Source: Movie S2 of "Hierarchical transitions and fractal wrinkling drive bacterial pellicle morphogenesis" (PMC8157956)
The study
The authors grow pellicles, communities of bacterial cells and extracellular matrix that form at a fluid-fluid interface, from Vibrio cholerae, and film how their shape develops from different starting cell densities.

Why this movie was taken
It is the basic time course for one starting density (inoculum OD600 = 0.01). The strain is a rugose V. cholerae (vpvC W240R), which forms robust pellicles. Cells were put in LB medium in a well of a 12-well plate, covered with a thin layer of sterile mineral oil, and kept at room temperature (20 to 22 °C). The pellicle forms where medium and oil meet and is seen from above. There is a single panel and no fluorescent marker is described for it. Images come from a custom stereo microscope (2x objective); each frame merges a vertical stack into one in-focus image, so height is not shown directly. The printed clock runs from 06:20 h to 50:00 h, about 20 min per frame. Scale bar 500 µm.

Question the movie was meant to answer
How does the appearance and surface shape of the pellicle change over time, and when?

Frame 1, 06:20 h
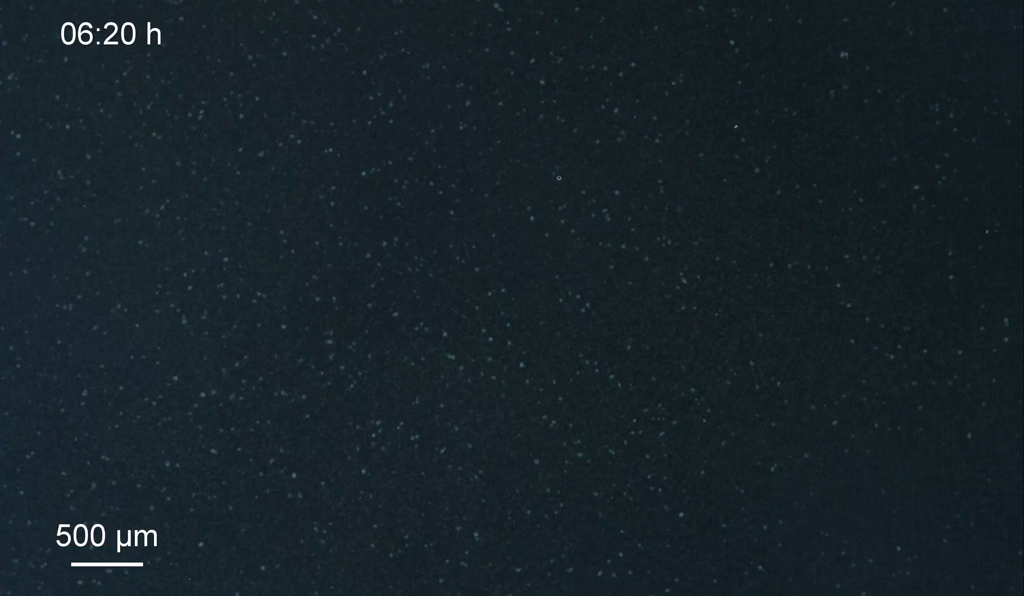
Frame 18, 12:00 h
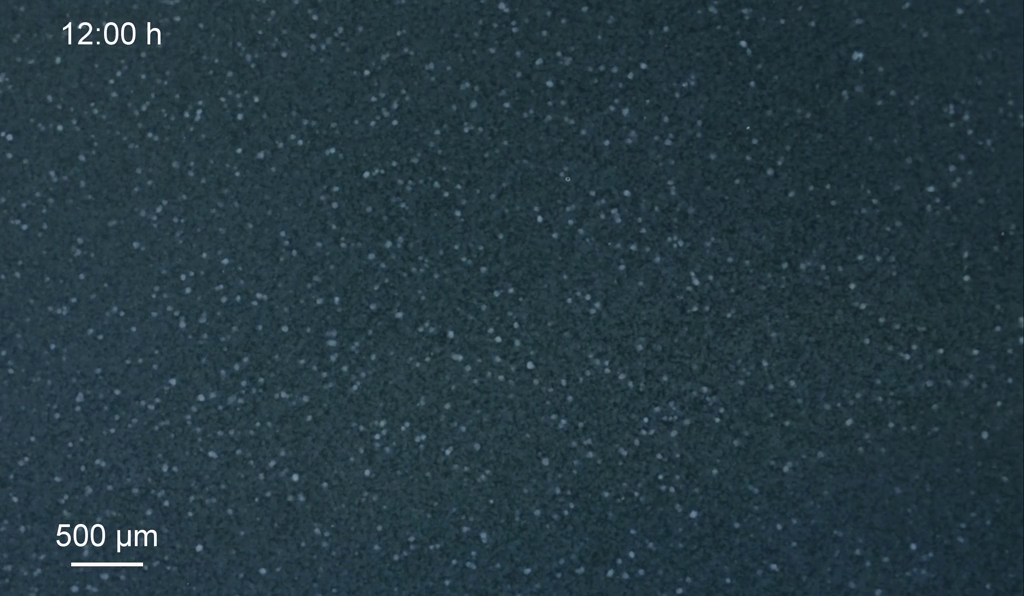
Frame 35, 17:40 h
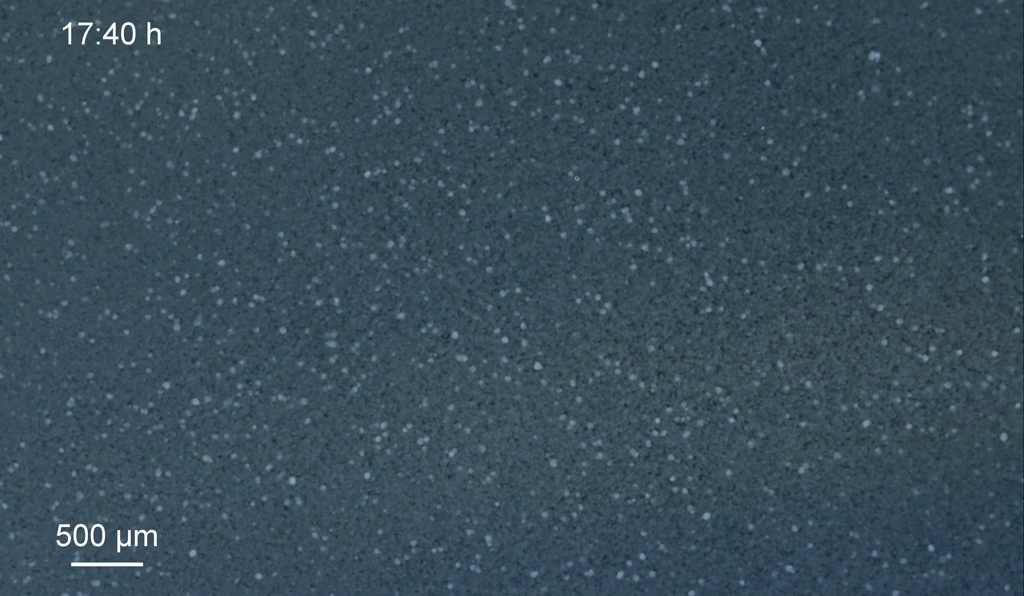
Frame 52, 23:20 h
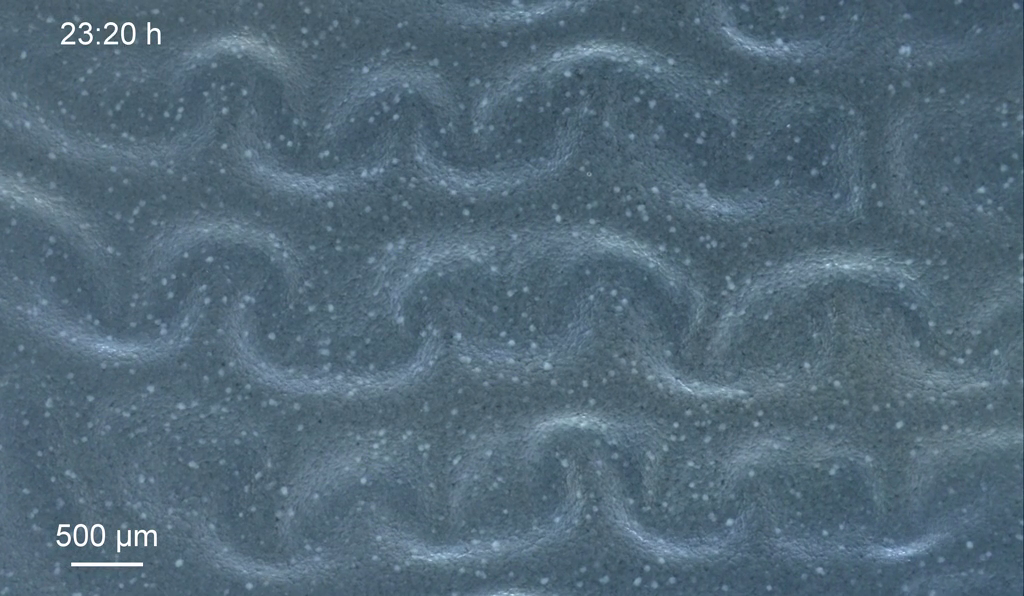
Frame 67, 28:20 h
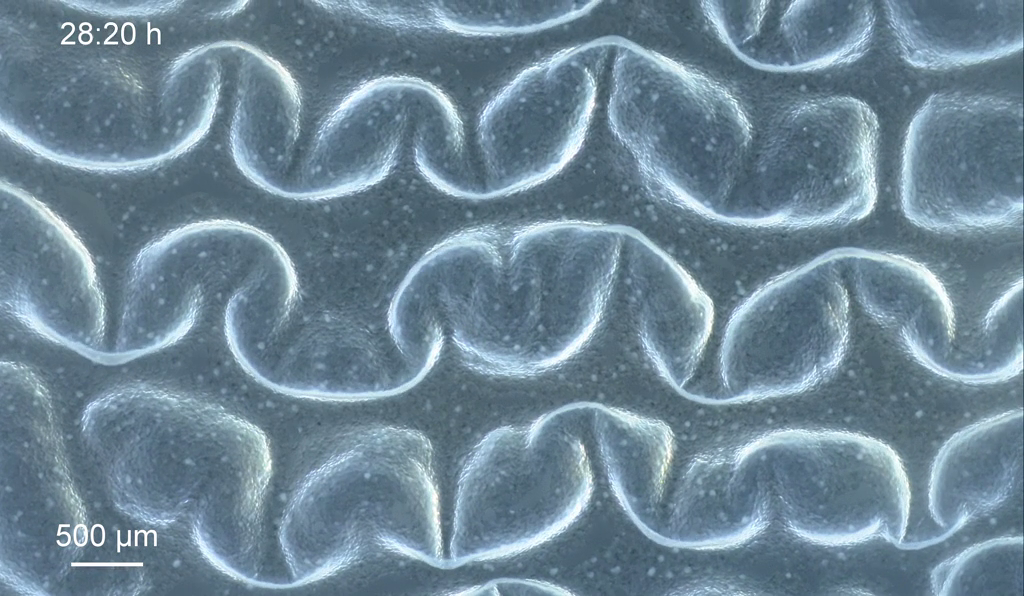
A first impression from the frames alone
Clusters move coherently over millimetres along one axis hours before any relief is visible, with a near-stationary zone inside the field. Individual specks can be followed for hours. Those farther along the axis move farther: a conspicuous one near the far end travels roughly 0.3 to 0.4 mm, one near mid-field about half that, and extrapolation puts the stationary point in the opposite quarter of the field (estimates by eye from the contact sheets). Motion begins around 08:00 h, when the clusters still look separate, and accelerates. A confined, uniformly growing film should not stretch by about 10% along one axis and hardly across it, so material must leave this field, for example toward a wall, up the meniscus or into folds outside the view. Inference: a surface-active or weakly gelled layer may couple the clusters before a visible sheet exists. Interfacial flow or evaporation is the main alternative.

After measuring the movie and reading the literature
Bacterial film stretches sideways hours before wrinkling
In one filmed patch of one floating bacterial film, the still-flat surface moved as one field and stretched about three times more along one direction than across it for hours, and the first wrinkles then lined up with that stretch.

The pellicle in this movie looks idle for its first 15 hours: specks brighten and then wrinkles appear. Tracking shows that it is not idle in the plane. Of 699 microcolonies in this one well, 672 could be followed from 08:40 to 21:00 h. They move as one smooth field that stretches about 10% along the long image axis and 3% across it, with hardly any shear. The far cluster the first reader noticed moved 0.33 mm.

The cause is untested. No cell-free or matrix-less well was filmed, and the whole-well movie S4 could not be tracked.

The timing needs correction. Stretch begins near 07:40-08:00 h with a pulse around 10:00 h, slows, and then climbs with a doubling time of about 3 h. It becomes less one-sided, from 5:1 to 2:1. The near-stationary zone moves by more than 300 px in frames the authors had registered, so it is no special part of the film.

The stretch is not a camera effect. A z-stack changes scale by under 1% over 2.4 mm. Distorting optics would elongate every microcolony, yet their mean shape stays round, while the same measurement on a digitally stretched frame detects the change.

Texture between the clusters moves with them from 09:20 h, in 125 of 125 windows. The seemingly separate clusters share a moving layer, either a gel or a flowing interface. The late ramp is best explained by growth: it accelerates, gains about 13% in area, and its transverse part drops to about zero as relief appears. Where the area goes was not filmed. Low-density movie S3 shows shared motion and a similar areal gain, but it first contracts for hours and then expands almost equally in both directions. The one-axis form therefore repeats in 0 of 1 testable movie, and growth alone does not explain the contraction.

One link was not in the first reader's note. The first crests run along the stretch axis to within 1-2 degrees, although shading biases that measure the same way beforehand; the crests are plain by eye. A film relieved along x and confined along y should do this. The paper calls the direction apparently random and presumes it follows the largest stress; no in-plane displacement is reported in the text, Figs 1, 2 and 5, or the supplement text. Alignment is clear in one movie only, so it is a correlation. My searches found no pellicle strain measured before wrinkling, but they covered only open titles and abstracts. Tracking several whole wells, with tracer beads in cell-free and matrix-deficient wells, would decide it.

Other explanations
1. Stage drift plus zoom (<1%): zoom is isotropic, exx/eyy is 3; a z-stack over about 2.4 mm changes scale by only 0.5-0.8% and shifts the image a few px (a different recording).
2. Optical stretch through a changing oil meniscus (about 3%): would elongate every colony image. Mean aspect ratio 1.017+-0.011 (frame 8) and 1.019+-0.009 (frame 44); a digitally stretched frame 8 gives 1.076+-0.011, so it would be seen.
3. Interfacial flow, evaporation or surfactant gradient without a connected film (about 20% as main cause of the ramp, about 50% for the early pulse). For: S3 contraction, the non-monotonic pulse. Against: smooth ramp and the fall of the transverse rate at buckling; oil overlay limits evaporation.
4. Uniformly growing confined film: excluded as a full account; non-uniform growth or a yielding rim remains open.
5. Special fixed spot in the film: not supported; any expanding field has a null point, this one moves over 300 px.

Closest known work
PMC8157956 (source, opened): nearest. Same movie; planar growth, compression, then wrinkles along an 'apparently random' axis. Left as new: the measured in-plane strain while flat, its timing and anisotropy, and its alignment with the first crests in this one well.
PMC9561665 (opened, passages): same group, matrix mutants; confluent layer then compressive stress; registered images. No pre-wrinkle strain in passages read.
PMC9005697 (opened, passages): B. subtilis; interfacial elasticity rises before a robust confluent pellicle is seen, and the pellicle shifts vertically about 200 um. Mechanics preceding visible film is thus known in kind; no in-plane displacement in passages read.
PMC5736630 (not opened, abstract opening): P. aeruginosa elastic films at an oil-water interface.
PMC9565707 (not opened, abstract opening): simulated passive films, deformation history and wrinkle pattern.
PMC9486643 (not opened, abstract opening): biomass movement in B. subtilis colonies on solid medium.

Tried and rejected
- Whole-well tracking in S4: no correlating texture, no conclusion.
- Fixed stationary zone: null point migrates.
- Optical stretch: colony aspect ratio with a stretched positive control.
- Zoom or parallax with height: S1 stack.
- Strain axis against ridge axis in S3: too weak to count.
- Two combined scripts returned nothing; rerun in smaller pieces.
Measurements against the reading: S3 contraction and near-isotropy; S2 pulse and slowdown; shading bias in the crest measure before relief; eyy of 5-7% at far left.

